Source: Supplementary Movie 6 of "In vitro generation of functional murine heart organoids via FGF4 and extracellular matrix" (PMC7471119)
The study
The authors culture embryoid bodies made from mouse embryonic stem cells on a laminin-entactin gel with the growth factor FGF4, aiming to grow heart organoids, and compare their structure, gene expression and function with embryonic mouse hearts.

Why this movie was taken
It is part of the electrical testing of the organoids. It is a propagation map of one organoid at culture day 11; no test drug is mentioned for this movie. By the stated method, organoids are stained with the voltage-sensitive dye di-4-ANEPPS, treated with blebbistatin to remove motion artefacts, and recorded at 37 °C with a high-speed camera (500 frames per second, 20 µm per pixel). Single panel: the greyscale image is the organoid on a dark background. Coloured pixels laid over it presumably mark electrical activation; no colour key is given. A clock in ms at lower right, partly cut off, reads 372 in the first frame and about 816 in the last. No scale bar.

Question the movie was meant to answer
Where and when does electrical activation appear in the organoid, and how does it spread, if at all?

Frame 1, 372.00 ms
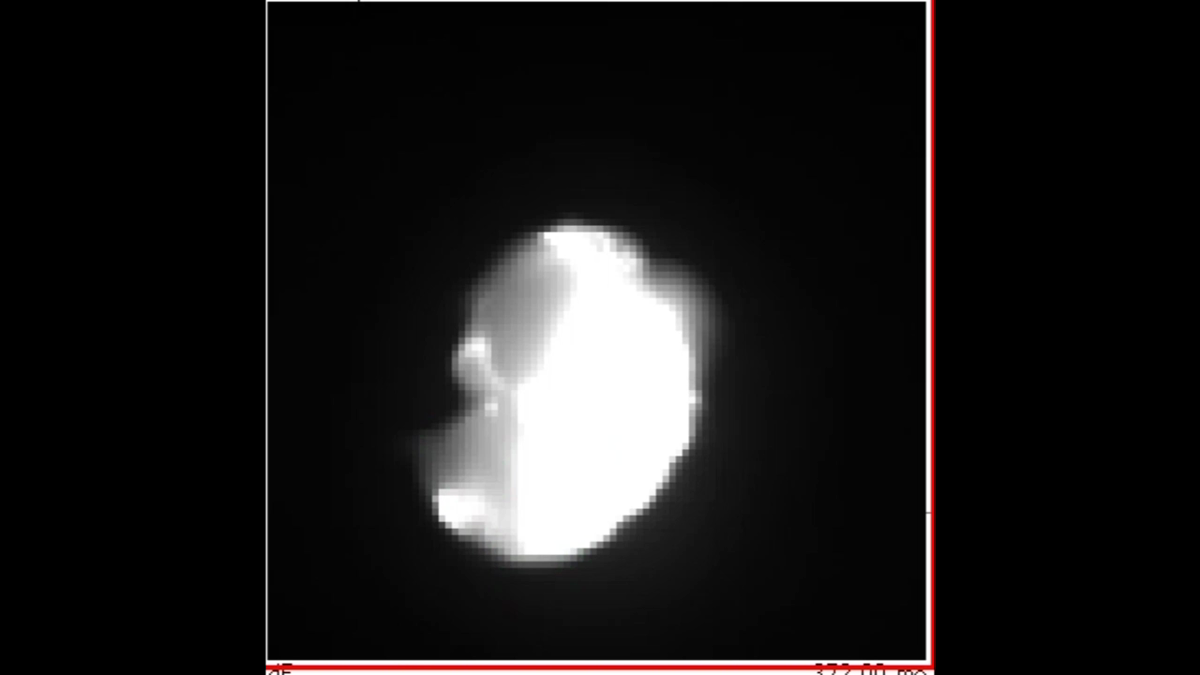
The subject is a day-11 heart organoid, a ball of tissue grown from mouse embryonic stem cells that should contain cardiomyocytes able to excite one another. In heart muscle generally, a pacemaker-like group depolarizes spontaneously, inward sodium and calcium currents generate the action potential, and gap junctions pass current to neighbouring cells, so that excitation travels as a wave and triggers contraction. Here blebbistatin blocks myosin, uncoupling contraction from excitation, while di-4-ANEPPS in the cell membranes reports voltage through small fluorescence changes. The recording therefore asks where this organoid fires first, and whether its cells are coupled well enough to carry the impulse across the tissue.

At 372 ms no activation pixels overlie any part of the organoid, so the mapped tissue is probably between beats, with its cardiomyocytes polarized and waiting for the next impulse. The tissue is uneven: a large, strongly fluorescent mass adjoins two dimmer regions separated by a notch, with small bright spots at their margins. These differences probably reflect dye uptake, tissue thickness and focus, and the main mass looks saturated, so brightness here does not identify depolarized cells. The dimmer regions could be chamber-like or non-muscle tissue, but this frame cannot tell.

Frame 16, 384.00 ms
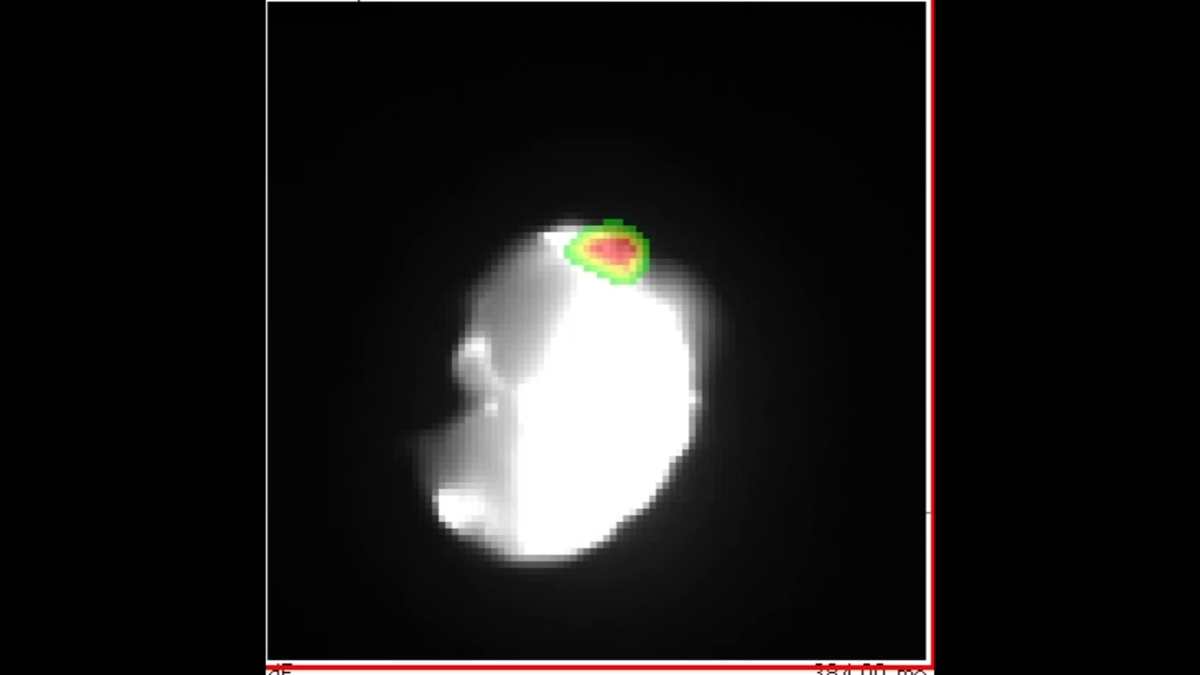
The organoid begins to fire at one edge: cardiomyocytes in the small cap at the end of the large mass probably depolarize together, the first activation seen in this recording. Signal appears there by 376 ms, in a patch about 100 µm across, and by 384 ms it covers roughly 250 µm. The patch widens mostly before 380 ms; afterwards its border almost stalls while its centre climbs to what is presumably the highest level.

A stationary centre that keeps strengthening suggests a local upstroke more than a travelling wave. Rising over at least 8 ms, it could reflect the slow, calcium-dependent upstroke of pacemaker-like or immature cells, or many cells firing slightly out of step and averaged in each pixel. The apparent spread may be gap-junction conduction, or simply blurred signal crossing the display threshold.

The rest of the organoid shows no activation. It may be waiting, poorly coupled or non-muscle; if the detector is saturated over the main mass, voltage changes there would be hidden.

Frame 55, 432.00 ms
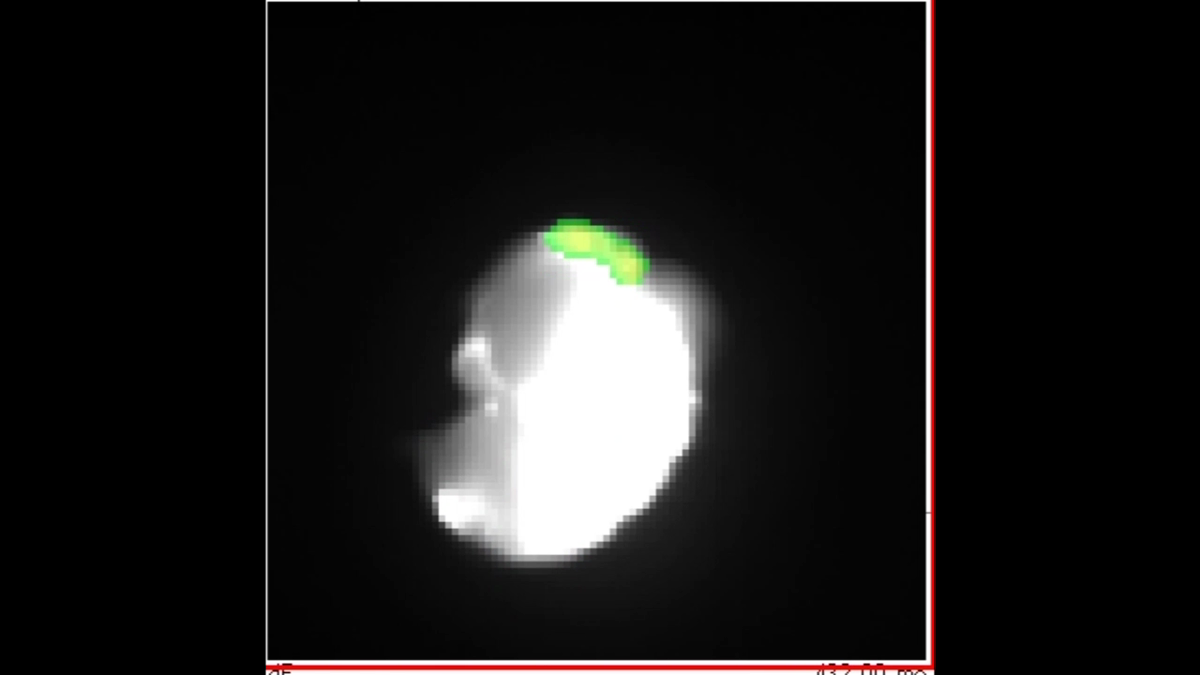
The cap of cardiomyocytes completes its upstroke and begins to repolarize, without passing a visible wave to the rest of the organoid. Signal strengthens to about 394–400 ms while the patch lengthens from roughly 250 to 320 µm along the edge, mainly toward the dimmer region; the border had therefore not really stalled at 384 ms. This could be slow gap-junction conduction over a short distance, or weaker depolarization crossing the display threshold.

From about 408 ms the signal falls, and by 432 ms only low-level activity remains. Presumably calcium current is inactivating while outward potassium current restores the resting potential. The decline is slower than the rise and has no flat plateau, as in many immature mouse cardiomyocytes. The side facing the main mass recovers first, leaving a crescent along the outer rim, perhaps because rim cells fire later or have longer action potentials. Residual contraction could also produce such an edge-following signal.

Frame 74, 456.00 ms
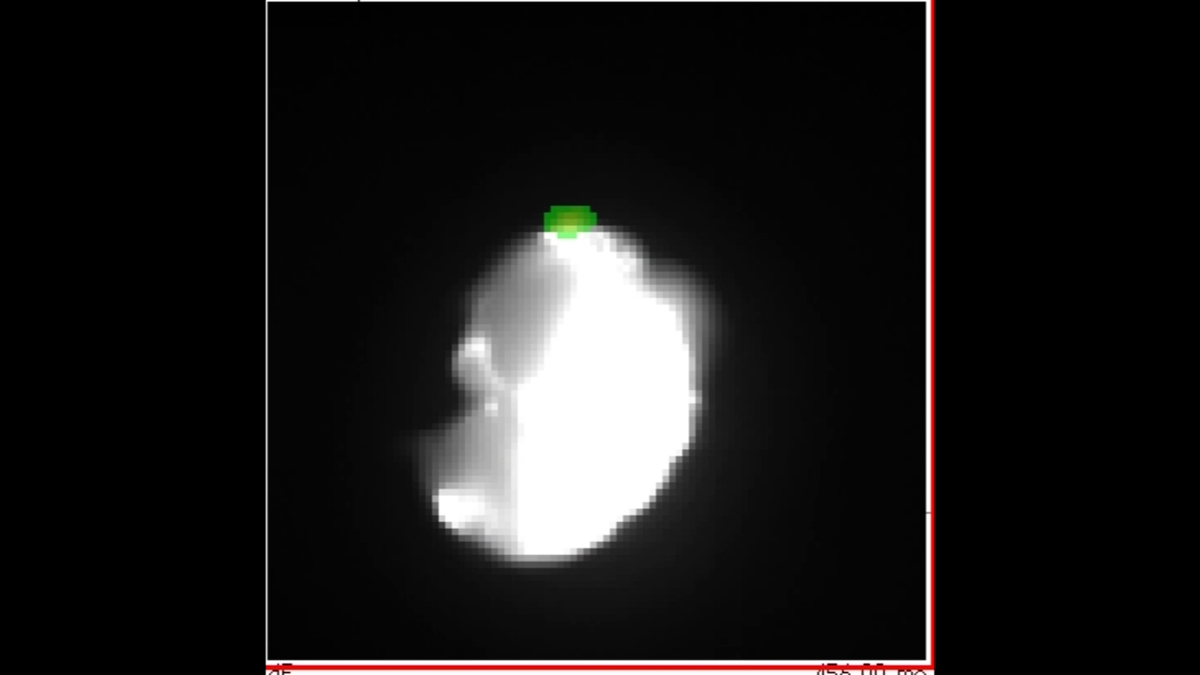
The cap of cardiomyocytes finishes repolarizing over most of its width by about 440 ms, so the local electrical event outlasts its first appearance by roughly 65 ms. Recovery is uneven: the crescent thins in the middle by 436 ms, its end away from the dimmer region drops out by 440 ms, and only the end bordering that region keeps a signal. Those last cells may have fired later or have less repolarizing potassium current.

However, the remaining patch barely shrinks after 440 ms. It drifts outward until, at 456 ms, it is about 160 µm wide and lies mostly beyond the tissue rim, where few or no membranes can report voltage. Scattered fluorescence, or slight tissue movement because blebbistatin block was incomplete, explains this better than conduction. This weakens my earlier suggestion that rim cells have longer action potentials. The impulse still shows no spread into the rest of the organoid.

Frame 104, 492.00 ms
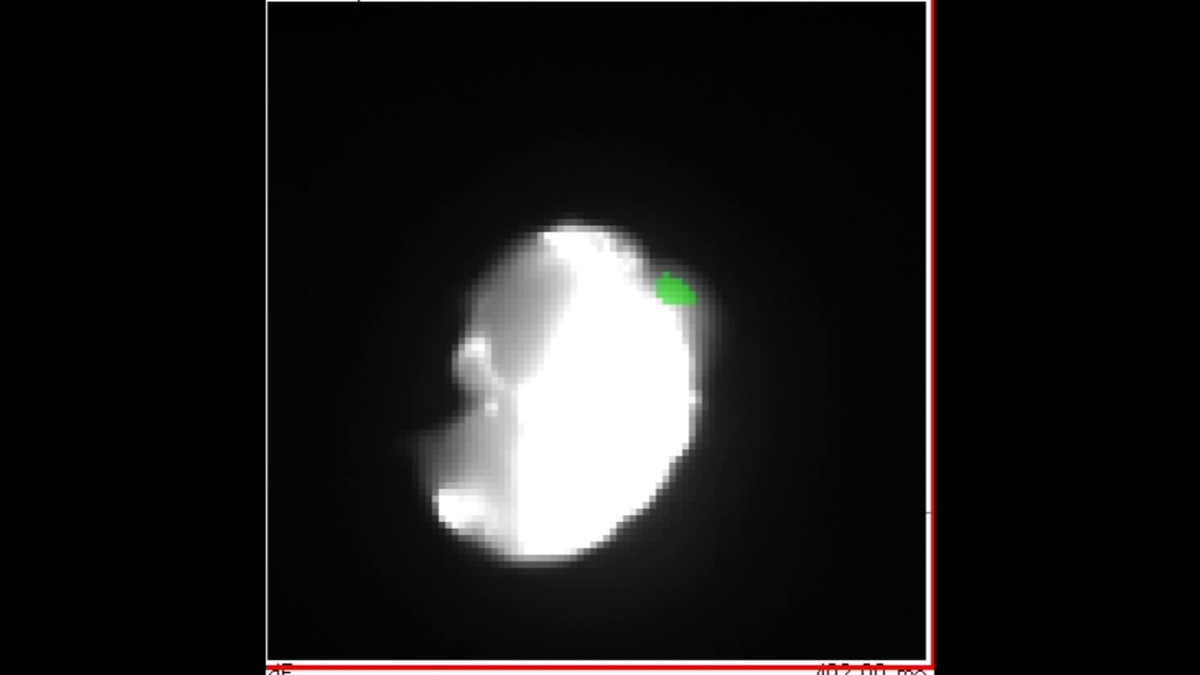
A second group of cells at the organoid's margin probably starts to depolarize just as the cap's event ends. Between 486 and 492 ms, signal appears along the dim shoulder beside the main mass, on the side away from the large dimmer region. It is about 120 µm across, centred only about 210 µm from where the cap first fired, and comes about 115 ms after that.

The two groups almost touch: the new patch begins about 30 µm beyond the area the cap's signal covered at its peak. If the cap drives the shoulder, the impulse is held up at a narrow boundary more than it is slowed over a distance. Poor coupling could do this; in rabbit hearts mapped with the same dye, rapid pacing lengthens a step delay between atrium and atrioventricular node from 26 to 89 ms (PMC10154624). An independent pacemaker is equally possible; a constant delay on the next beat would favour coupling. If they are coupled, my earlier "no spread" was premature.

The cap's residual signal beyond the rim shrinks to one pixel by 486 ms. This gradual fade fits scattered light from late repolarization, or tissue relaxing after residual movement.

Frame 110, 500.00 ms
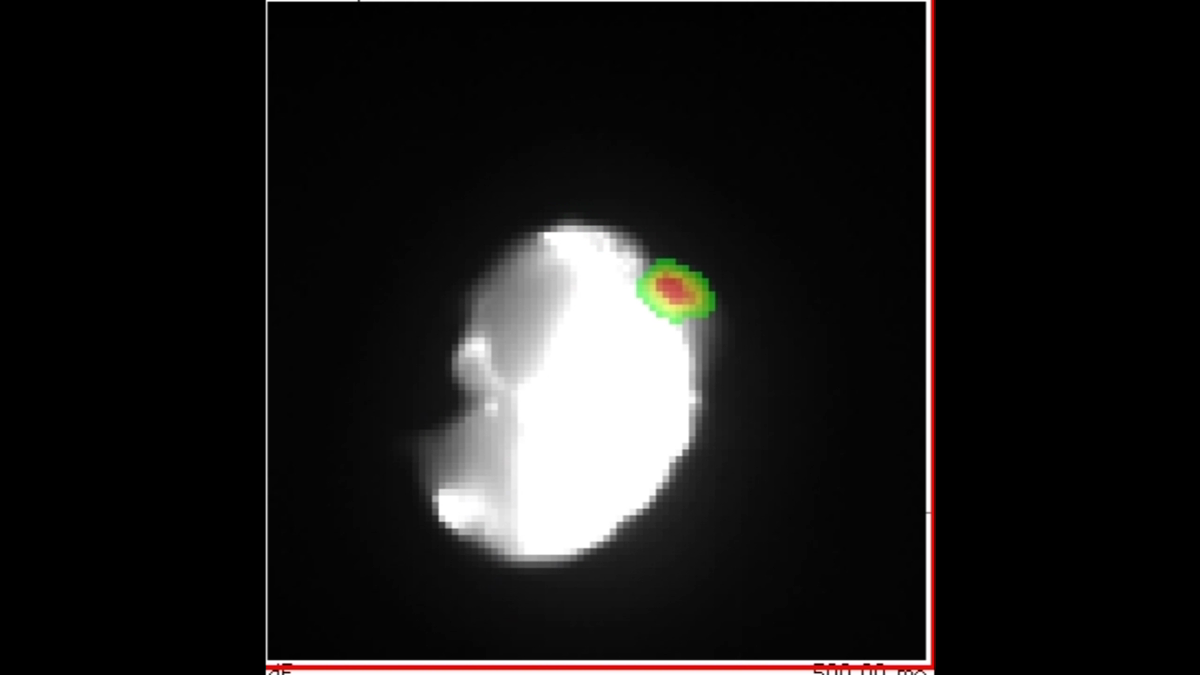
The cardiomyocytes in the shoulder are now in full upstroke, confirming that the faint signal at 492 ms was the start of a real local event. Over 8 ms the signal climbs steadily to what is presumably the top of the scale, while the patch roughly doubles in width to about 240 µm. Its strongest point stays fixed, and its border moves about 60 µm both toward and away from the cap.

This symmetry suggests a small group depolarizing nearly together, with inward current raising voltage at one focus. A wave crossing from the adjacent cap should have entered from one side. A deeper wave could still emerge here, so delayed coupling remains possible. The apparent outward speed, about 7 mm/s, may reflect slow gap-junction conduction or blurred signal crossing threshold; the part overlying saturated tissue probably comes from smoothing.

The rise resembles the cap's, perhaps because both contain similarly slow, immature cells, though shared filtering could also match them. The patch now overlaps the edge of the area the cap activated about 100 ms earlier. Cells there may be firing twice, or blur may mix two neighbouring groups; the rest of the cap remains silent.

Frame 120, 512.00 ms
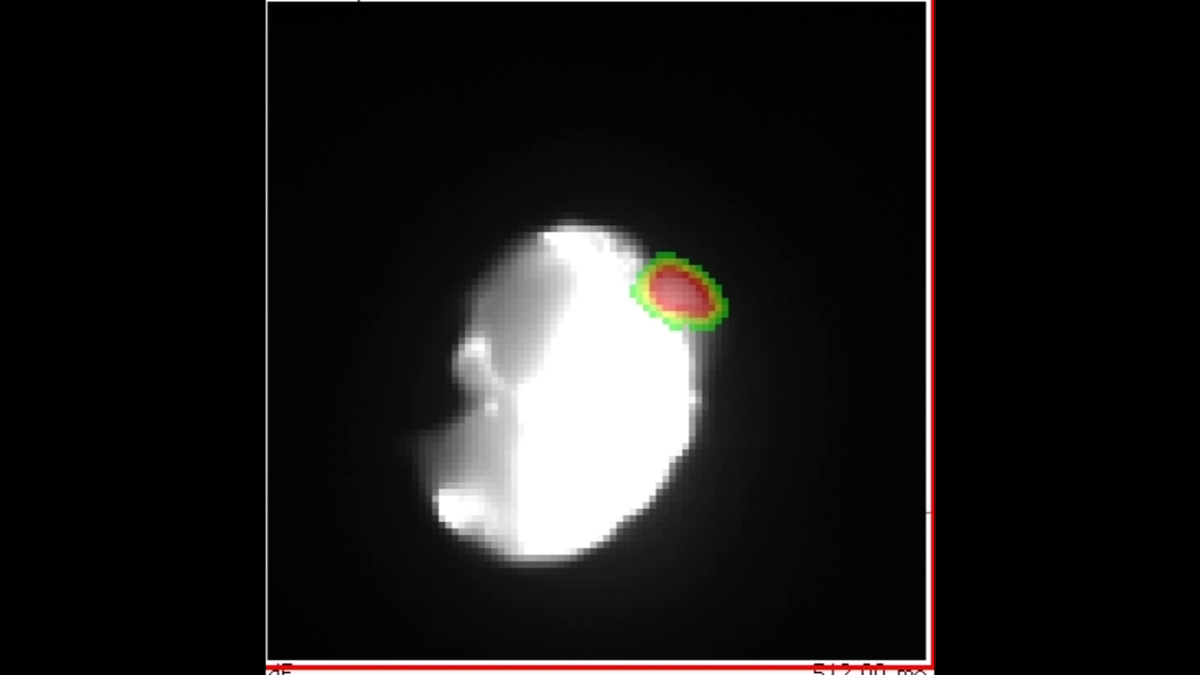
The shoulder's cardiomyocytes approach the peak of their action potential, with inward current probably now nearly balanced by growing outward potassium current. The strong-signal core widens from about 130 to 200 µm, mostly by 508 ms, then changes little. This near-plateau comes roughly 20 ms after first activation, much like the cap's rise, so both groups may share slow, immature upstroke kinetics, or the same temporal filtering.

Recruitment is no longer symmetric. The patch lengthens from about 240 to 300 µm, gaining roughly 40 µm on the outer side away from the cap but only 20 µm toward the cap. Slightly later firing along the shoulder could cause this, which weakens my earlier symmetry argument against an impulse arriving from the cap's side. However, the outer tip reaches the faint tissue rim, where blur or a dim baseline could exaggerate spread.

The overlap with the cap's former edge grows slightly, but the rest of the cap and the dimmer regions show no activation, so visible excitation remains local.

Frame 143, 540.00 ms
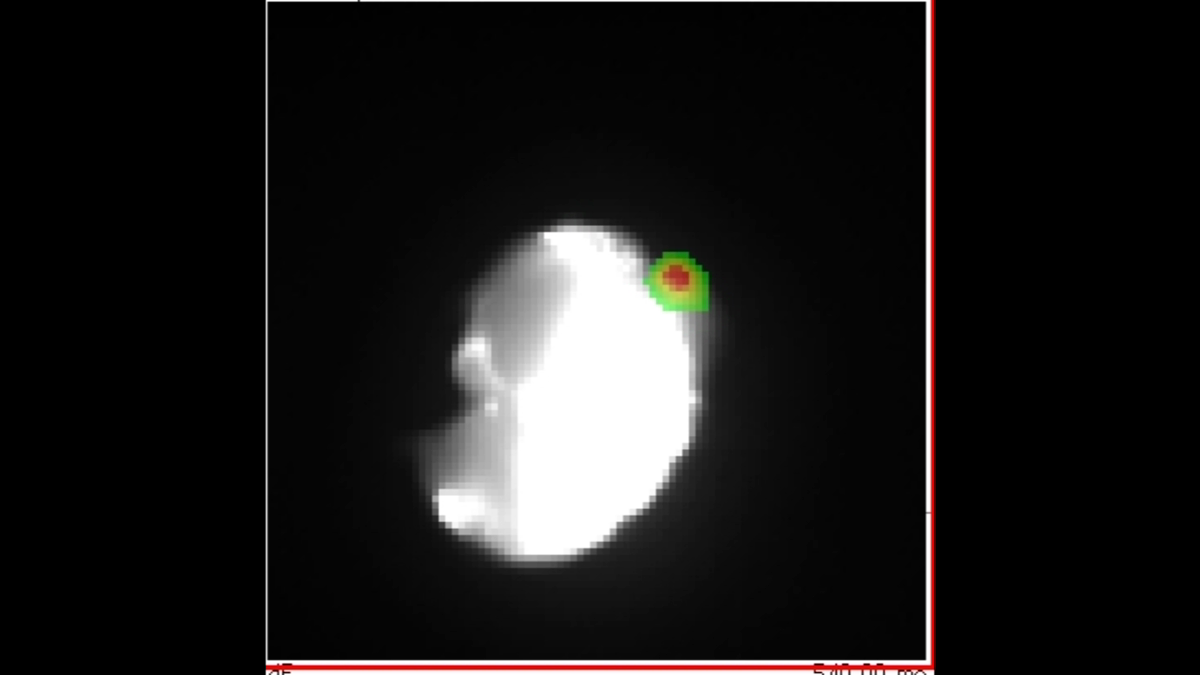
The shoulder's cardiomyocytes pass their peak and begin repolarizing, presumably as calcium current inactivates and outward potassium current takes over. They recover gently until about 526 ms, then faster: the strong-signal core shrinks from about 200 to 80 µm, and the whole patch from about 300 to 200 µm. About 50 ms after onset their strong core is down to roughly a fifth of its peak area, whereas the cap at the same stage still held about a third, so the shoulder's action potential is probably similar or slightly shorter.

Cells facing the main mass recover first, as in the cap; the tip away from the cap follows, leaving the strongest signal about 40 µm closer to the outer rim and cap side. That tip joined late yet recovers early, so my earlier idea of delayed firing there weakens; a weaker signal crossing threshold, or shorter action potentials, fits better. Because both sites retreat outward, residual movement or scatter may contribute.

Most of the cap and the rest of the organoid stay silent, so this second event also shows no onward conduction.

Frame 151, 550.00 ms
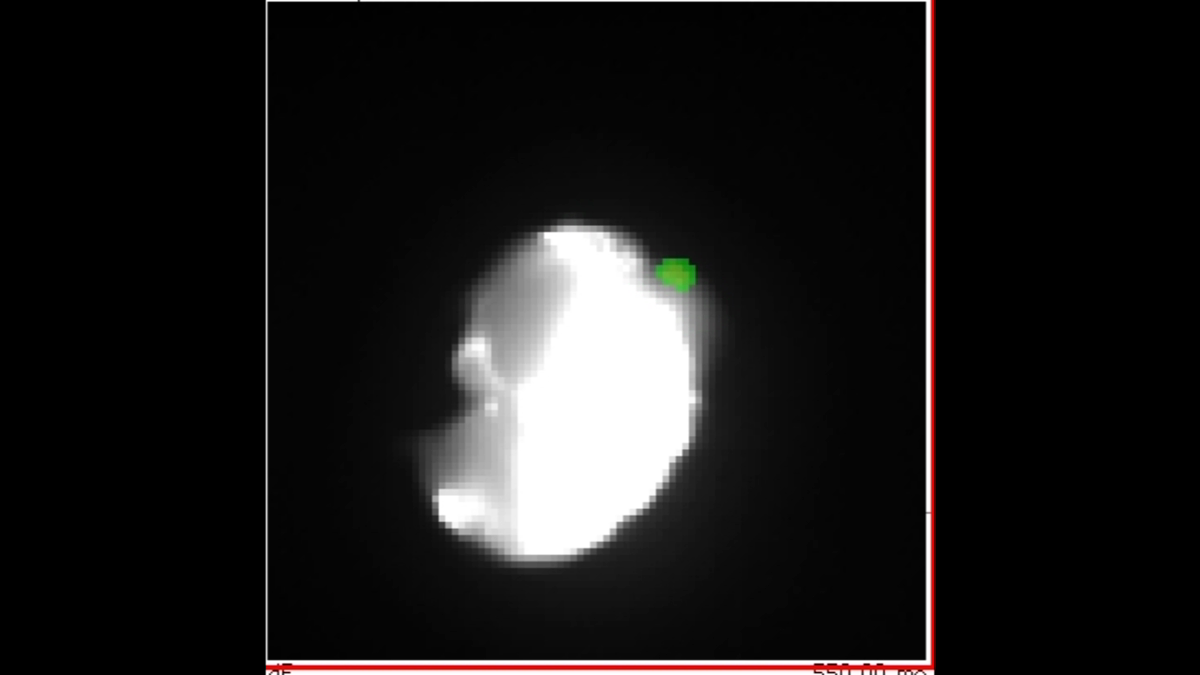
The shoulder's cardiomyocytes now enter rapid late repolarization, presumably because calcium current has largely shut off while outward potassium current continues to pull voltage back to rest. In 10 ms the strong signal falls to near the lowest displayed level, its core gone by about 546 ms, and the patch shrinks from about 195 to 120 µm. The main-mass side and the tip away from the cap still clear first.

The signal fades almost in place, without the clear outward drift of the cap's remnant. That favours real voltage recovery over tissue movement, although the last cells sit at the dim rim, where scatter could contribute.

About 60 ms after onset, the shoulder's patch is down to about a fifth of its peak area, while the cap's, though weak, still covered nearly two thirds. This supports a slightly shorter event in the shoulder, perhaps from stronger repolarizing potassium current or cells recovering more nearly together. Neither the cap nor the dimmer regions fire as it recovers, so no onward impulse is visible.

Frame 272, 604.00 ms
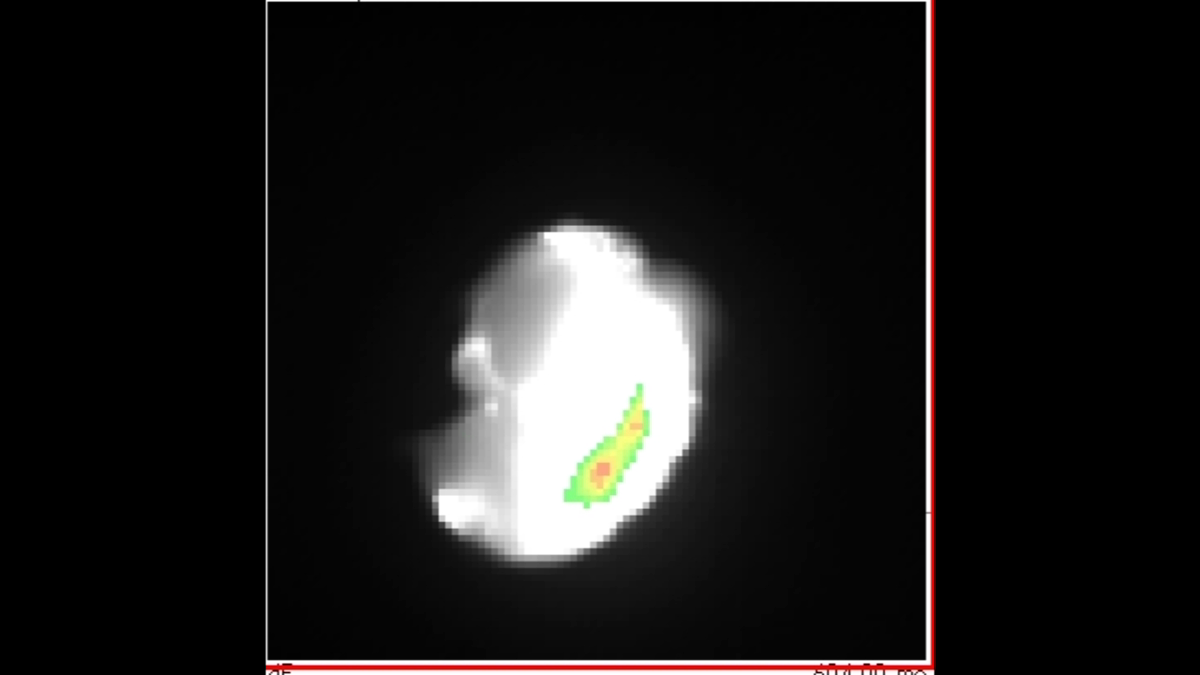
After the shoulder recovers, a third group of cells begins to depolarize, probably cardiomyocytes inside the large main mass. A weak spot about 60 µm across appears at about 600 ms, roughly 270 µm from the shoulder and 110 ms after it fired. It lingers with little growth until about 645 ms, then lengthens into a strip, reaching 200 µm by 670 ms. In the current frame it is about 430 µm long, so the cut-off clock probably reads 694 ms, not 604.

Unlike the earlier sites, this activation advances mainly one way, away from the shoulder. Its front creeps at about 2 mm/s at first, then roughly 5, then 10 mm/s, while the starting point clears by about 655 ms and the strongest signal develops near the front. That resembles a small focus that slowly depolarizes before it captures its neighbours through gap junctions, with growing recruitment, though residual movement or thresholding could mimic it.

About 140 µm of tissue between shoulder and spot stays silent. Delayed coupling through unseen deeper cells is possible, but an independent pacemaker remains plausible. Signal here weakens my suggestion that saturation hides the main mass: some may be saturated only on the display.

